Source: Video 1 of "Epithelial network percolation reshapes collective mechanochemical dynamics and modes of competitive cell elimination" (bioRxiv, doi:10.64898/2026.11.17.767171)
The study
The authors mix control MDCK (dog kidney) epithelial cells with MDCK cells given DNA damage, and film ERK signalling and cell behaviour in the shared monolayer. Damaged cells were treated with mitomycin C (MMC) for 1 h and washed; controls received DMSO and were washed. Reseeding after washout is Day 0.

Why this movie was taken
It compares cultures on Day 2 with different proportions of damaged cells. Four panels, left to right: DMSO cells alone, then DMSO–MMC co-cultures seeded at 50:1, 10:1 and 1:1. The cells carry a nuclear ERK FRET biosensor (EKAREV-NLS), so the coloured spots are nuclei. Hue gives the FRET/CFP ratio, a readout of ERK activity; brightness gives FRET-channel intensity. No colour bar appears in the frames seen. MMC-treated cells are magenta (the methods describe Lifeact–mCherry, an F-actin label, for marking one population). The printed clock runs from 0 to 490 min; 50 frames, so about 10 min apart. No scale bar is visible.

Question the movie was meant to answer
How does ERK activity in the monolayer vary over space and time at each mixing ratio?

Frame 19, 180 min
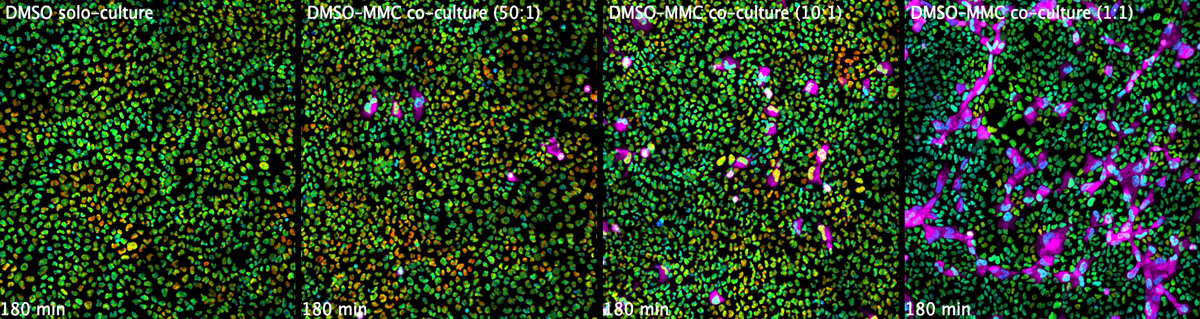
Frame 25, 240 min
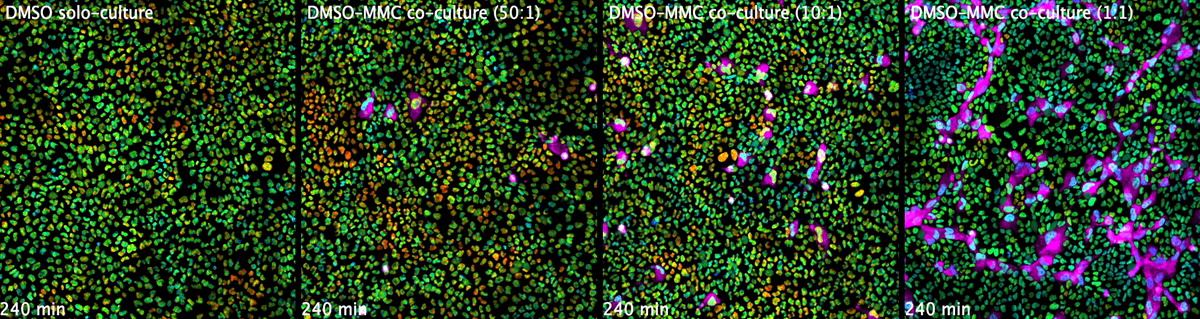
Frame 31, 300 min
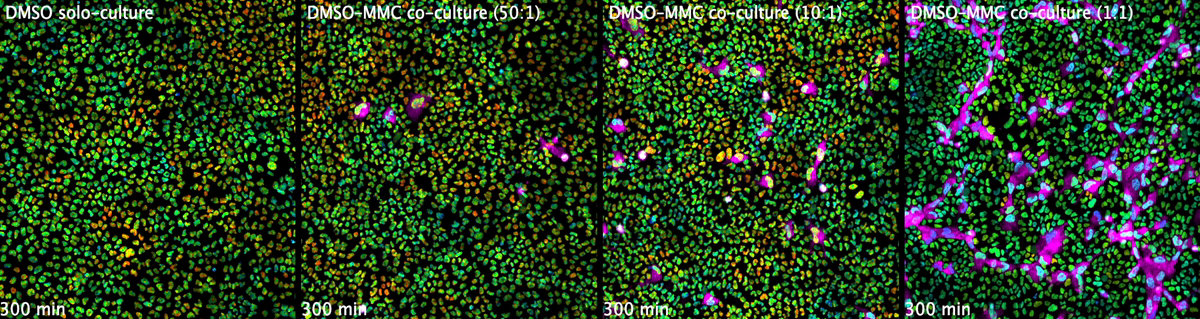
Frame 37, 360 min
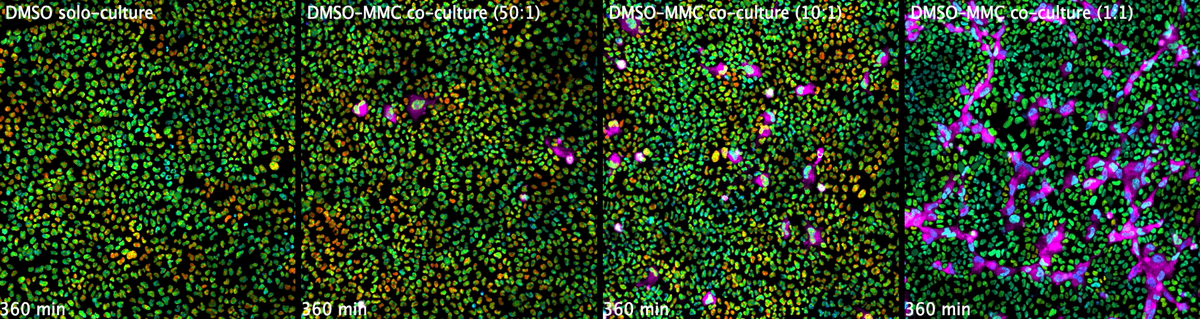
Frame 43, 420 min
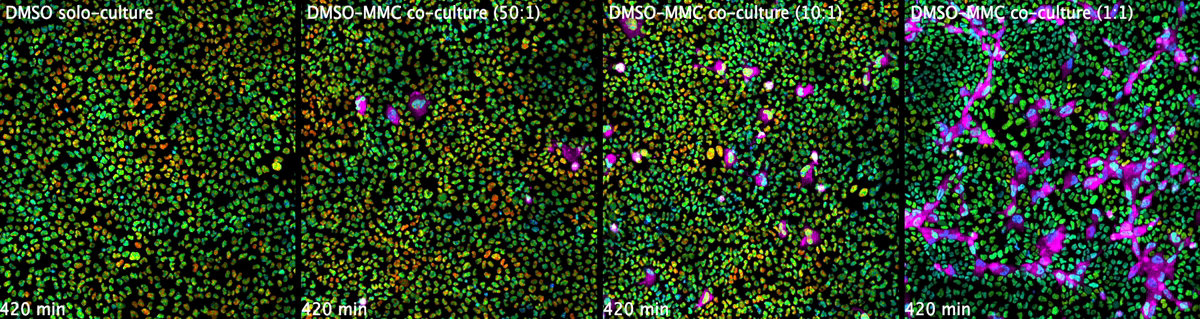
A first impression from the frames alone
One damaged-cell neighbourhood repeatedly re-ignites ERK, like a local pacemaker. Frames: small groups of high-ratio DMSO nuclei appear beside this damaged cell or the gap to its partner at about 130-140, 280-300, 360 and 430 min. The broad 380-400 min pulse also passes through here. Quiet intervals separate these episodes, and the group sometimes lights before a wider patch does. Inference: an arrested cell that pulls on its neighbours or sheds EGFR ligand could set a fixed ignition site even if its own nucleus often joins late. DMSO cells alone also ignite focally, so the unusual part would be recurrence at one place rather than ignition itself.

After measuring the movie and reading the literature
Repeated ERK flashes between two damaged cells
Small groups of healthy cells between two DNA-damaged cells did light up with ERK activity several times in eight hours, but so did other spots, including spots in a sheet without damaged cells, so a pacemaker is not shown.

First, what could not be tested. Whether a damaged cell starts the pulses needs 1-2 min sampling, ablation or ligand-shedding mutants; none exist here. My last test for a general bias toward damaged cells returned no output, and my methods detect planted flashes weakly.

The flashes are real. Small groups of orange normal nuclei appear beside this damaged cell, or between it and its partner, at 130-140, 270-280, 360 and 430-440 min, with a broad pulse near 390. A disc tracked in the gap, magenta removed, recovers all five dates plus one at 10 min. Three of the five pulses, at 130, 280 and 360 min, are stronger in the gap than around it. At 390 and 440 min the surroundings are hotter, so those two belong to wider activity.

A fixed source does not follow. Flash centres move around the damaged cell, and a disc on that cell is unremarkable. The gap itself ranks high in its own panel: six episodes, P=0.02 with a tight disc, 0.13 with a wide one. But 14% of random DMSO-only sites and 20% of 50:1 sites match it; a stricter hue limit gives 3% and 7%. On a grid, 103 of 775 DMSO-only sites and 145 of 784 at 50:1 have five or more local episodes, against 48 of 784 at 10:1. Only 2 of 22 gaps between damaged neighbours do. Two cautions cut both ways: the site was picked after viewing, and the other panels are redder overall, which inflates their counts.

Does ignition in general favour damaged cells? At 10:1 sites near them have about 2.1 episodes against 1.24 far away, and cleaned event starts just exceeded all 14 same-panel phantom masks in 3 of 6 settings. DMSO phantoms reached as high in those settings, and at 50:1 there was no bias. I leave this open and small.

The paper plots multi-peaked ERK traces at these ratios (Fig. 1D), a period of about 100 min after percolation, and an ERK rise around damaged cells about to round up (Fig. 6F-I). It reports no pacemaker in what I read. The nearest result I opened is ERK waves in normal neighbours of oncogenic cells, through ADAM17 and EGFR. The most economical reading is local flashes of an already pulsing sheet, noticed at one of its busier spots. The cause of the flashes is untested.

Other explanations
1. This damaged cell, or pair, acts as a pacemaker by pulling or shedding EGFR ligand: about 6%. For: local flashes in 3 of 5 episodes; gap rank in its panel; one event-count setting gave 5 starts near cell and gap, P=0.08. Against: disc on the cell is average; centres move; other settings gave P 0.31-1.0. No force, ligand, ablation or 1-2 min data exist.
2. General mild bias of ignition toward damaged cells at 10:1: about 18%. For: sites within 20 px have about 2.1 contrast episodes against 1.24 beyond 35 px. Event starts within 20 px: 0.56-0.83 against phantom masks 0.40-0.66. After cleaning, 0.56-0.71 against same-panel phantom means 0.55-0.63; the real value just exceeded all 14 same-panel phantoms in 3 of 6 settings. Against: in those 3 settings the DMSO phantom maximum equalled or exceeded it; the other 3 were within range; no bias at 50:1 after cleaning and no distance gradient there; one field. The deciding re-masked gradient test returned no output.
3. Magenta colour bleed as sole cause: about 2%. Orange nuclei come and go while magenta stays and lie beyond the exclusion margin (inference).
4. Pre-extrusion ERK rise as in Fig. 6: about 2%. Both cells persist to 490 min; failed attempts are not excluded.

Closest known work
Nearest: PMC7498266 (opened, passages). Cells with sustained oncogenic ERK trigger ADAM17-AREG-EGFR-dependent ERK waves in normal neighbours, whose ERK pulses. Same: living abnormal cell as source beside normal cells. Differs: oncogene in a different cell line, mechanism tested.
Source preprint (opened): ERK rise round damaged cells about to be extruded; differs because these cells persist.
PMC9499537 (opened, passages): focal ERK waves around apoptotic cells in colon monolayers; source dies.
PMC11308913 (opened, passages): radial apoptosis-induced ERK waves in MCF10A; source dies.
PMC8548211 (opened, passages): MDCK ERK waves, sometimes in random directions away from leader cells; no damaged cells.
PMC6220176 (abstract only): stochastic ERK pulses started by protrusions.
Left as new: only a repeated source at a persistent DNA-damaged cell, which this movie does not establish.

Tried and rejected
Site counts by disc mean and maximum gave P 0.04-0.86 for the damaged cell, by setting; the lowest values came from disc maxima, which are noisier near masked pixels. Event starts first looked enriched near damaged cells; phantom masks reduced this, and cleaning reduced it to the edge of the phantom range at 10:1 and removed it at 50:1. Event linking barely detected planted flashes, so local hot-pixel traces were used; these raise planted counts from 1.4-2.1 to 2.9-4.5 but have low single-site power. Final re-masked gradient test: no output.

